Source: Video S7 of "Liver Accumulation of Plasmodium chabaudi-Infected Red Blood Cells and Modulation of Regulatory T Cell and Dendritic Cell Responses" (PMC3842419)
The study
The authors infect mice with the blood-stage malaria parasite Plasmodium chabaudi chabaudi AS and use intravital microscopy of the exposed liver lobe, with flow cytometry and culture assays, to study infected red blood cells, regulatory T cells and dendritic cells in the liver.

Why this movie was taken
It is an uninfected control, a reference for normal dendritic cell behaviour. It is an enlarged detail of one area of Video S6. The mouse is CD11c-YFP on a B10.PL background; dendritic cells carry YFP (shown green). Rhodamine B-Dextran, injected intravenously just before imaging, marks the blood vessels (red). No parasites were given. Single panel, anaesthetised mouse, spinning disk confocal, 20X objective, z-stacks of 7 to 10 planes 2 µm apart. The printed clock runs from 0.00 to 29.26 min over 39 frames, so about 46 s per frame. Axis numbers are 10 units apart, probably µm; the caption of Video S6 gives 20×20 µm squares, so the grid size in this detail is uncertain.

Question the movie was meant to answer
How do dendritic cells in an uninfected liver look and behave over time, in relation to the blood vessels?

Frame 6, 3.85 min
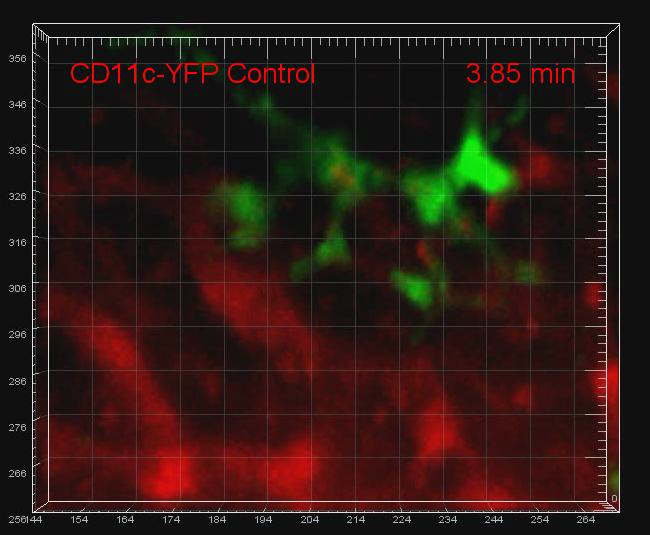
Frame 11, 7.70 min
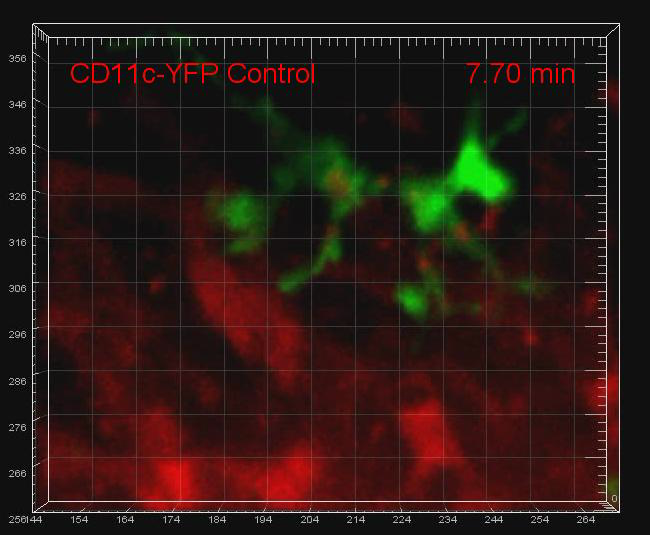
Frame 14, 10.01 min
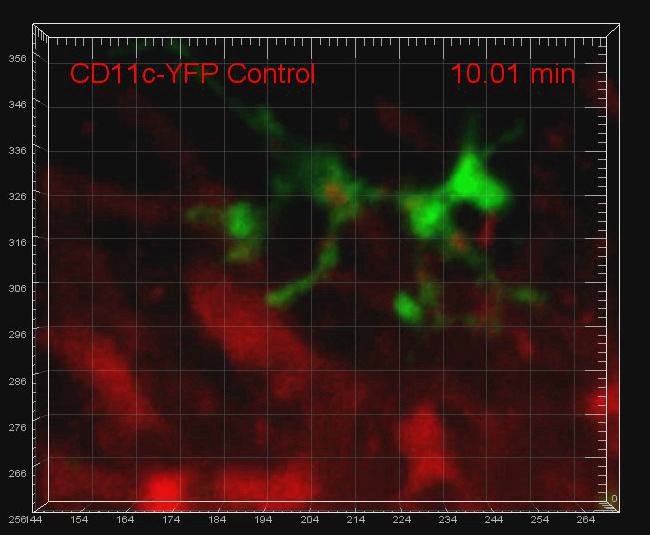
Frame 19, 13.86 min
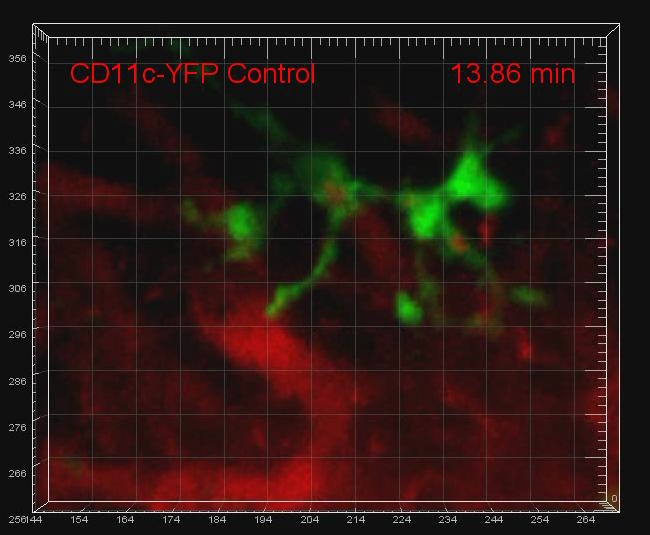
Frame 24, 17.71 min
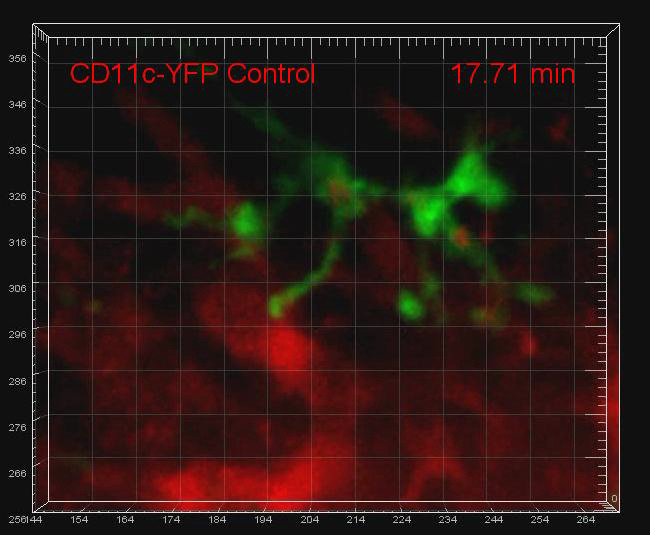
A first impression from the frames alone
Filled dextran column moves toward the junction twice, at only several µm per minute. Seen: filled signal first retreats toward the junction (frames 9 to 11). A separate patch then appears at the far end, joined by a thin thread in frame 12, and becomes an elongated column by frame 14. The centre of that column shifts toward the junction through frames 15, 17 and 18, by about 20 to 25 µm in 4.6 min (rough reading). The notes treated these as refilling and fading, not as two passes in one direction. Established: plasma and red cells move orders of magnitude faster. Inference: a slow object or process could set the edges, such as a crawling leukocyte that excludes dextran, a narrowing that travels along the vessel (stellate or endothelial), or a compacted blood-cell plug. A vessel tilting through the shallow stack is the main rival, because the tissue slides during frames 6 to 15.

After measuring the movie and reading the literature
Slow dark gap travels along a liver capillary
In one healthy mouse liver, a dark gap about one cell wide moved along a dye-filled capillary at roughly 6-7 µm per minute, possibly an unlabelled immune cell creeping through, although a slow plug of red blood cells was not ruled out.

What cannot be tested comes first: there is no leukocyte or red-cell label in this vessel, no separate z plane, and no measurement of flow. The movement is seen; its cause is inferred.

Liver sinusoids are barely wider than a white blood cell, so in dextran-filled plasma a cell that fills the lumen should appear as a dark gap. The first reader saw a filled column move slowly toward a junction twice. The event is real in this one vessel, but what moves is better described as a dark gap.

Video S6 shows the same tissue at twice the time resolution. The column empties from its far end, then a new patch appears behind, linked briefly by a thin thread, and grows toward the junction. The gap between them travels from 22.6 to 48.5 µm at 7.0 +/- 0.6 µm/min, median width about 9 µm. Tissue slide explains a small part. The second pass is different: its edge jumps about 15 µm in one 23 s step as red filling changes across mid-field while green stays in focus. The vessel then stays largely dark.

A vessel tilting through the stack predicts one-way change tied to the slide. Instead, counting the target, 6 gaps appear in 5 of 8 hand-chosen vessels of the recording. The clearest is a notch in a bright vessel that moves along and closes behind itself. The other five run at 8-17 µm/min, all away from the convergence point, which would also fit slow flow. A blind tracker recovered 3 of the 6, not the target; chance gave 0.28 on average but 3 at most.

In Video S4, 1 of 2 moving Tregs examined sits at the front of a 20-25 µm dark stretch that later refills, but the vessel was dark ahead of that Treg before it moved. So the Treg did not by itself make the gap. The other darkens dextran only where it parks. S3 showed no gap in 10 vessels.

I favour an unlabelled leukocyte, perhaps with packed red cells, at 55 %; a red-cell plug alone is close behind at 28 %. Figure 3, which shows this area, marks only dendrites, and the text read does not mention the gaps. Crawling at about 10 µm/min, independent of flow, is established for iNKT cells in sinusoids. What is left as new is the travelling loss of dextran. Labels for leukocytes and red cells at 1 s intervals would decide.

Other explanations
1. A slow red-cell train or plug in near-stagnant flow, without a leukocyte (about 28 %). For: granular vessels after f29 and filling changes in several vessels at f29-33; S4's stretch is longer than one Treg and goes dark before it moves; five of six gaps share a direction. Against: compact, roughly cell-sized gaps in several vessels, with refilling behind. It probably explains the second pass and the lasting darkness.

2. Tilted vessel sliding through the stack, or focus drift (about 7 %). For: the tissue slides about 6-7 µm during S6 f15-31, in the same general direction as the gap. Against: the vessel refills after emptying; other gaps run the opposite way and some occur well after the slide (f53-61); green correlation is stable. The deciding test, separate z planes, cannot be run.

3. Travelling constriction by stellate or endothelial cells (about 5 %). For: it would also give a moving dark segment. Against: gaps in several vessels within one half hour. The wall is unlabelled, so this is not tested.

4. Aliasing of rapid, unrelated fillings (about 3 %). For: 46 s sampling in S7. Against: S6 at 23.4 s shows intermediate positions. Faster aliasing, including at the f29-30 jump, is not excluded.

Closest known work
Nearest, opened: PMC4438604, review of NKT intravital imaging. Hepatic iNKT cells crawl on the luminal side of sinusoids at about 10 µm/min, at random and independent of blood flow. Same: resting liver sinusoid and speed range. Differs: labelled cells; the passages read do not describe a travelling loss of plasma tracer. What is left as new is only that gap, seen without a cell label.

PMC7527534 (opened), review of live liver imaging: iNKT cells patrol sinusoids without directional bias; dextran is routinely used to monitor sinusoidal flow. Same differences.

PMC1073691 (Geissmann 2005, primary report cited by both): not in the open collection, not read.

PMC8962364 and PMC8754422 (listing only, not opened): leukocyte-linked capillary stalling in brain. Different organ, and stalls rather than a travelling gap.

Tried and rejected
- Focus jump as the cause: green step correlation and field intensity stay in their usual range at the key steps.
- Drift alone: 2.5 µm (up to 4-5 µm by the red estimate) against 26 µm of gap travel.
- Blind detection of moving dark voids: S6 3 tracks vs 0.28 shuffled mean, maximum 3 in 40 shuffles; S3 1 vs 0.88; S4 0 vs 0.07, although the Treg-led dark stretch is visible by eye. The detector is insensitive, so its negatives count for little. It also gave 2 bright directed tracks in S6 (null mean 0.45, maximum 2).
- S3 kymographs of ten vessels: drift and fading, no clear slow dark diagonal.
- Kymograph lines were chosen by eye (8 vessels). The automatic fit for both lower-left events was spoiled by outlier points (slopes -0.7 and -0.6 µm/min); a check refits only the continuous runs, a choice made after seeing the plot. Upper-right was refitted to f53-57, leaving out the stationary points f58-59.
- Failed scripts: a check (template match of S6 to S7 not obtained).

